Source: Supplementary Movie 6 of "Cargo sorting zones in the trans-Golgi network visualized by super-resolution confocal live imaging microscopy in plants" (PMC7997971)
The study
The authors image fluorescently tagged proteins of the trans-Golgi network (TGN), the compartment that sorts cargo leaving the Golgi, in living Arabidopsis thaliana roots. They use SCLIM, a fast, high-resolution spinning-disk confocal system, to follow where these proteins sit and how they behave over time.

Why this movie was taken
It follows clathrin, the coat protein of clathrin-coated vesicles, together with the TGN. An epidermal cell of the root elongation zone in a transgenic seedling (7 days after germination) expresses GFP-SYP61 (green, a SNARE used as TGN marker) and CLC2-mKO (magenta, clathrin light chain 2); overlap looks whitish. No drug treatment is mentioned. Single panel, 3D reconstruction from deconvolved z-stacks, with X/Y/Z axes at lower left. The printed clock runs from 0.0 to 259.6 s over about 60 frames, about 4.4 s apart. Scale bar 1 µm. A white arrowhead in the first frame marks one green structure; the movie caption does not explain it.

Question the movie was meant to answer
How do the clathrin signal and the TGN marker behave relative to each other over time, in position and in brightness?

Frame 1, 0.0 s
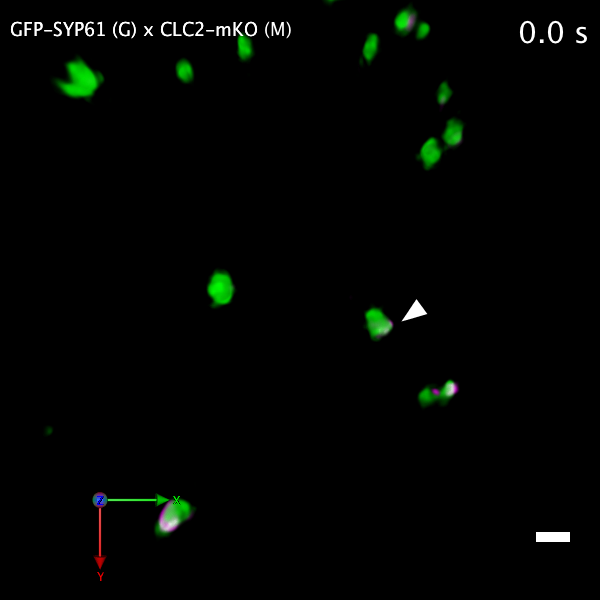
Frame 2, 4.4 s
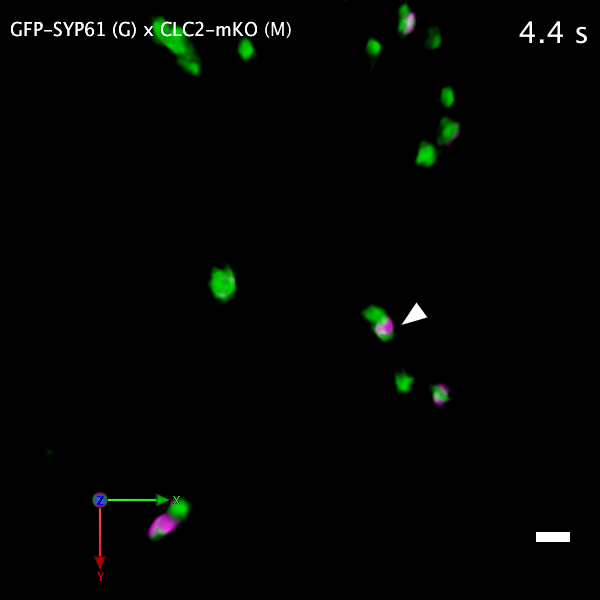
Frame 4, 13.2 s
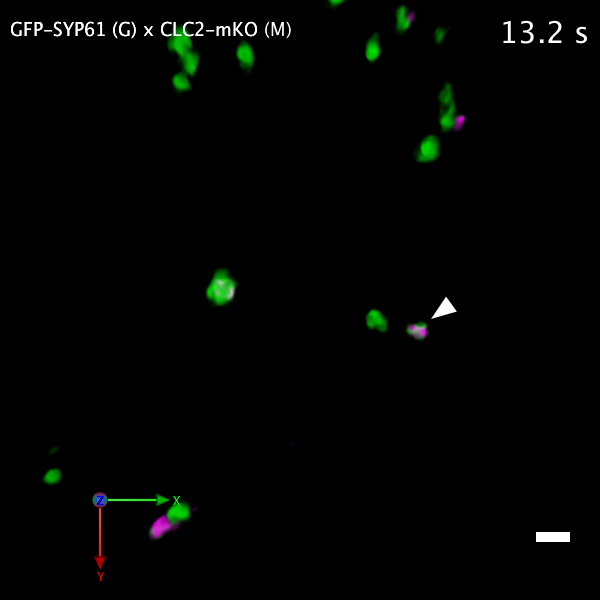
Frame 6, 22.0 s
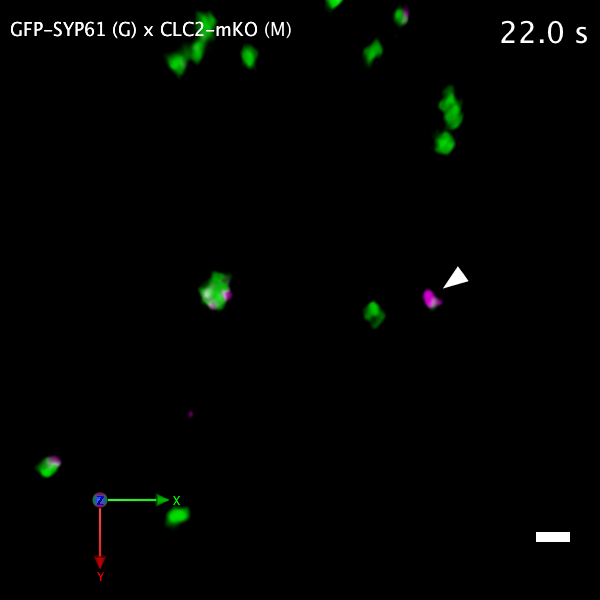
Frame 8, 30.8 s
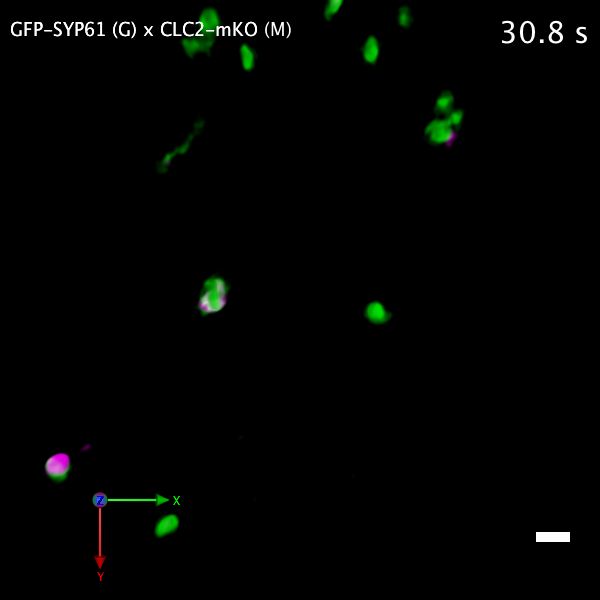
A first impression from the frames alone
One TGN repeatedly builds and loses a clathrin zone, with near-bare intervals between rounds. Seen: on what is very probably the same slowly drifting body, CLC2 domains form and are lost by 13.2 s, about 92 s, 180 s and 246 s. Each loss is followed by tens of seconds with little or no detectable CLC2. Established: clathrin cycles on and off membranes, but a coat that cycled only vesicle by vesicle should give a roughly steady patch on a body this size. Inference: the whole zone behaves like a relaxation oscillator, with a build-up, release and refractory phase, perhaps limited by adaptor, PI4P or cargo recharge. The four rounds differ in size (a small bud in round three), so this is not a strict clock.

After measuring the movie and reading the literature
One sorting station repeatedly sheds its clathrin patch
In a living plant root cell, one of seven tracked sorting compartments gathered a clathrin coat, lost it and regrew in at least three rounds in four minutes, and the first two of these rounds are already plotted by the paper's authors.

The decisive tests of the proposed cause could not be run: this movie has no Golgi marker, no raw 3D data and no perturbation, and the other movies are too short to show recurrence.

The observation itself holds, for one TGN. Of seven bodies tracked, one (the arrowed body) loses its clathrin three times, and a fourth time uncertainly; one more loses it twice. On the arrowed body losses end at about 9-13, 92, 180 and 246 s. On display clathrin is then almost absent for 48, 35 and 22 s. The body moves slowly and has no near neighbour for most of the run, and fixed measuring circles give the same curve. Rounds one and two are visible departures of a clathrin zone, round three a small bud, and in round four the whole body dims while moving fast.

The first reader missed that SYP61, the TGN marker, is also a sawtooth: it falls to 0.47, 0.53 and 0.82, then regrows through each gap. On five other bodies SYP61 was lower after six of six clathrin losses, by a measure that leans low. The best reading is that part of the TGN leaves with its clathrin and the remnant rebuilds. Serial peeling of new cisternae would look the same.

Several measurements speak against a stronger claim. Gaps shorten, so no fixed refractory period is shown. Three intervals (84, 88, 66 s) look regular (P = 0.018), but the last depends on round four. On this body clathrin returned only at high SYP61 (0 of 19 low frames, 4 of 7 high), yet size is confounded with time, and across bodies only four of six returns came at 80% or more of the earlier SYP61 level. Some bodies stay clathrin-poor at high SYP61. In two of three other clathrin movies the remnant keeps clathrin.

Much is already in print. Supplementary Fig. 4 follows this same body to 105.6 s and plots two releases, the gap and the SYP61 regrowth; it also shows clathrin at 44 s that the movie hides. The text describes accumulation before release. Rounds three and four and the recurrence times are not plotted. Yeast TGN clathrin builds similarly but ends with loss of the cisterna; HeLa clathrin leaves on detaching tubules. What remains is a hypothesis of a persistent, cycling plant TGN, to be tested by long tracking with a Golgi marker. An oscillator, and limitation by adaptor, PI4P or cargo, are untested.

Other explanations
1. Serial peeling: each zone is a newly matured cisterna rather than one refilling TGN. About 40%, and a form of the explanation above; same two-colour sawtooth, needs Golgi and cargo markers, not testable here.
2. Replacement by another TGN: under 5% to frame 53; not excluded in round 4.
3. Clathrin turned out of view: about 5% for rounds 1-2, where the zone is seen leaving; not excluded for faint signal in a surface-like rendering.
4. Display threshold: partly true, trims onset by about two frames; the authors' own plot is still near zero from about 13 to 40 s.
5. Clathrin-specific refractory chemistry: about 20%. For: several bodies regain SYP61 well before CLC2 returns. Against: shortening gaps.
6. Homotypic fusion refilling the body: about 5%; no merging body seen in the gaps.
7. Vesicle-by-vesicle cycling: about 5%; does not predict a separated zone of about 290 px (near 0.5 µm across) with a large SYP61 share.

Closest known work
Nearest: PMC7997971 (opened, the source). Same body, first two releases plotted in Supplementary Fig. 4c; left as new are only rounds 3-4 and the recurrence times.
PMC6703704 (opened, passages): yeast SCLIM. Clc1 starts as dots on an existing Sec7 cisterna, grows to cover it, then fragments and the cisterna disappears; same build-up, but terminal.
PMC11567898 (opened, passages): HeLa. Clathrin leaves the TGN on detaching ARF1 tubules; no repeat on one site in the passages found.
PMC9402974 (opened, passages): review. Secretory zone matures into GI-TGN; no repeat timing in the passages found.
PMC13491243 (opened, passages): Arabidopsis clathrin in secretion; its lifetimes are at the plasma membrane.
PMC6426420 (Uemura 2019, GI-TGN): could not be opened, so an earlier report of repeated GI-TGN release is not excluded.

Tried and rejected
- Strict clock or fixed refractory period: gaps of 48, 35, 22 s; rounds differ in size.
- Common SYP61 threshold for CLC2 onset: onset values range 127-308 between bodies. Relative threshold: 4 of 6 only. Lower-left, bottom and left bodies sit at high SYP61 (about 200-300) with almost no CLC2 for many frames.
- Bare remnant as a general rule: 1 of 3 other CLC2 movies.
- Poisson test across bodies: too few complete gaps.
- Bleaching, track swap and ROI choice as the cause: rejected for rounds 1-3.
- SYP61 drop ratio as a sharp test on one body: arbitrary-time range 0.44-1.36 includes all three values (that sample includes the releases).
- Corrected from the first draft: six further losses on five bodies, not five on four; zero-CLC2 pixels over 99%, not 98%.

